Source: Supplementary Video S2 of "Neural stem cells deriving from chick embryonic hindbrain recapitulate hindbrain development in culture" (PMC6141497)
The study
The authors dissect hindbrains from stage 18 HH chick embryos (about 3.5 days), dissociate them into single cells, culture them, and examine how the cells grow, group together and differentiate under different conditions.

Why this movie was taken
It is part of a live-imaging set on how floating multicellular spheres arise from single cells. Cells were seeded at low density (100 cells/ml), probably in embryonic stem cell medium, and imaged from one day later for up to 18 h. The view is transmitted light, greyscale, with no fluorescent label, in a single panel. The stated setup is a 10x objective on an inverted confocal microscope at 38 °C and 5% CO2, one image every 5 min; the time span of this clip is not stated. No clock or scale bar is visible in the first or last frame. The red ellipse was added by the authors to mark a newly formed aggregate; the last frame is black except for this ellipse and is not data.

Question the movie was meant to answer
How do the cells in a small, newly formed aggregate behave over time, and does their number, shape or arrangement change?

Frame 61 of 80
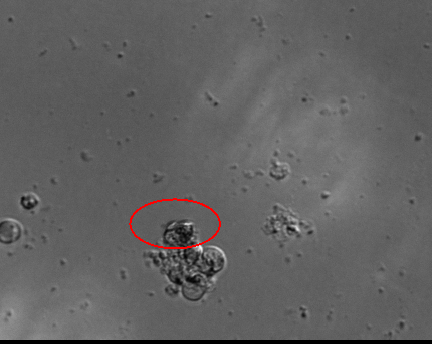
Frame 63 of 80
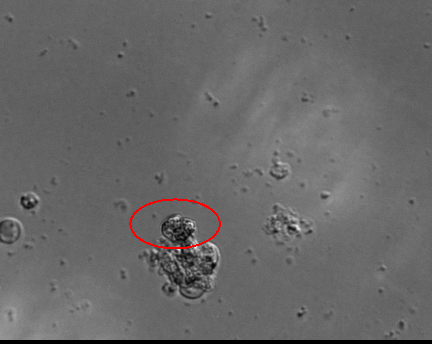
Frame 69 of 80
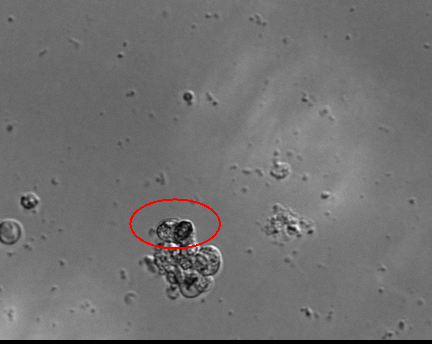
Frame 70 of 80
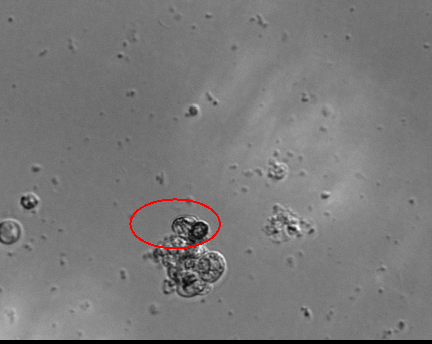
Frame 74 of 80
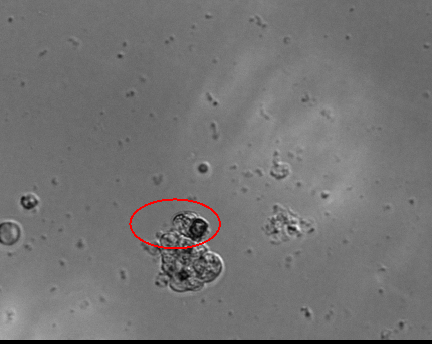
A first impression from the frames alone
The two bodies made by the late split differ clearly and lastingly in optical texture. The frames show a single rounded body at 59-60, a lobed and notched one at 61-63, and two bounded bodies by about 64. At 66-76 the body nearer the flank cell stays compact, dark and thick-rimmed, while the other stays paler and granular. The contrast survives a large swing of the pair (70-74) and its return (76), so one viewing angle does not explain it. Inference: this is an unequal division, with organelles or yolk partitioned unevenly or one daughter condensing and dying soon after cytokinesis. It could also be a single dying cell fragmenting. It matters because a split that yields one viable cell and one dying cell would not enlarge the sphere. Bodies lying at different focal depths could create part of the contrast.

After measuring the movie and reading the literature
Split leaves one dark and one pale body
In one floating cluster of chick hindbrain cells, one rounded body gave way to two of roughly similar size, one clearly darker than the other, but the film cannot show whether this was an unequal division or two touching cells turning into view.

The test that would settle this, a nuclear label with z-stacks from before the split, cannot be run on this film. What follows is one event in one unlabelled movie.

A small aggregate of chick hindbrain cells carries a dark member on top. The paper presents the clip as proliferation inside a young cluster. The first reader noticed that the two bodies present late on look unlike each other. That is correct: in 13 of 13 frames from 64 to 76 the body on the flank side is darker, about 0.4 of background against 0.7-0.85. The contrast holds while the pair swings and returns. It opposes the shading seen in three control cells, and sharpness measures do not mark either body as simply out of focus. In the one comparable pair, in S1, the difference is about 0.04.

Several measurements speak against the tidy story of one even cell making two unlike daughters. The dark side is measurable by frame 58, before the outline notches at 61-63. In frames 3-36 the member was elongated and already two-toned, and an across-shading part remains in 10 of 12 frames. Its darkest patch was then as dark as the later dark body. The member was round and even only at about 39-57. Shading explains part of the early pattern, and the control cells disagree on its direction, so two early cells are suspected, not shown.

Death of the dark body is weakly supported: it is as large as or larger than its partner and does not shrink. Summed darkness is the same before and after, about 230 and 235 units, which suggests redistribution of existing material and not new condensation.

A real split with unequal content (about 42%) and an existing doublet turning into view (about 38%) are nearly level. The wide round silhouette and the fitted area rise favour a split, though hand outlines show only about 9% growth. The early two-toned state, long rounding and tumbling favour a doublet. What the dark material is, and what becomes of either body, is untested.

Fig. 2Ae-g shows the same event with both bodies arrowed and the contrast visible in g, without comment. Unequal organelle inheritance between similar-sized sisters is already shown with labels in chick progenitors (PMC12706016). What is left is modest: a possible single example in a floating hindbrain aggregate, and a caution against reading this clip alone as clean proof of proliferation.

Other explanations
1. Two unlike cells were already touching, lay one behind the other at about 37-60 and turned side by side at 61-64. About 38%. For: elongated two-toned body in 3-36 with an across-shading part in 10 of 12 frames and equal darkest values; early aspect ratio about 1.25-1.6, like the later pair; the dark side appears before the notch; the cluster tumbles (lower-mass match 0.44 for 69-72, 0.64 at 37-38). Against: the round body, about 27 px across, is wider than either later body (15-19 by 20-24 px); early area is below the pair's; lower-mass matching is 0.71-0.84 for adjacent frames 60-64, with no exceptional tumble, but 0.64 over 60-64 as a whole, so this test is weak.
2. A daughter condensing and dying, or one dying cell fragmenting. About 12%. For: dark, compact, thick-rimmed look. Against: the dark body is as large as or larger than its partner, with no shrinkage or continued blebbing in 13 frames, and similar darkness in 6-36. Needs a death marker.
3. Depth or focus only. About 7%. Against: 13 of 13 frames keep the sign, and sharpness measures do not mark either body as the blurred one. Without a z-stack it may contribute.
4. Shading, red line, flicker or compression. About 1% for frames 64-76.

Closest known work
Nearest opened: PMC12706016 (passages). Chick neural progenitors often divide mitochondria unequally between sisters of nearly equal volume, and the sister with fewer becomes a neuron. Same: chick neural progenitors, similar size, unequal content. Differs: labelled, spinal cord tissue, many divisions, fates tracked. Left as new: at most one unlabelled example in a floating hindbrain aggregate, content unknown.
PMC8836802 (passages): lysosomes unequal in 31 of 155 human neural stem cell divisions; labelled, different species.
PMC6141497 (opened): same event, shown as division, inequality not discussed.
PMC12322191 (abstract opening only): C. elegans neuroblast giving a surviving and a dying daughter with unequal mitochondria.
PMC3367915 (abstract opening only): neural progenitors adhere within seconds, so a pre-existing doublet is plausible.

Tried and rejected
Automatic ellipse fits locked onto one body or the aggregate in several frames, including 69, 71, 72, 74-76, so only frames whose overlay enclosed the body are used. Half-circle contrast took in the halo in early frames and was replaced by two interior discs, then split along and across the shading axis; the three control cells disagree on that axis (126-177 deg), so the across-axis part in frames 3-36 may hold leftover shading. Figure time stamps were not used as a clock: by eye, panels e, f and g do not give a constant frame interval. Rigid matching of the lower mass is noisy and does not settle rotation. Three searches for sister-cell death after neural progenitor division found no closer match.

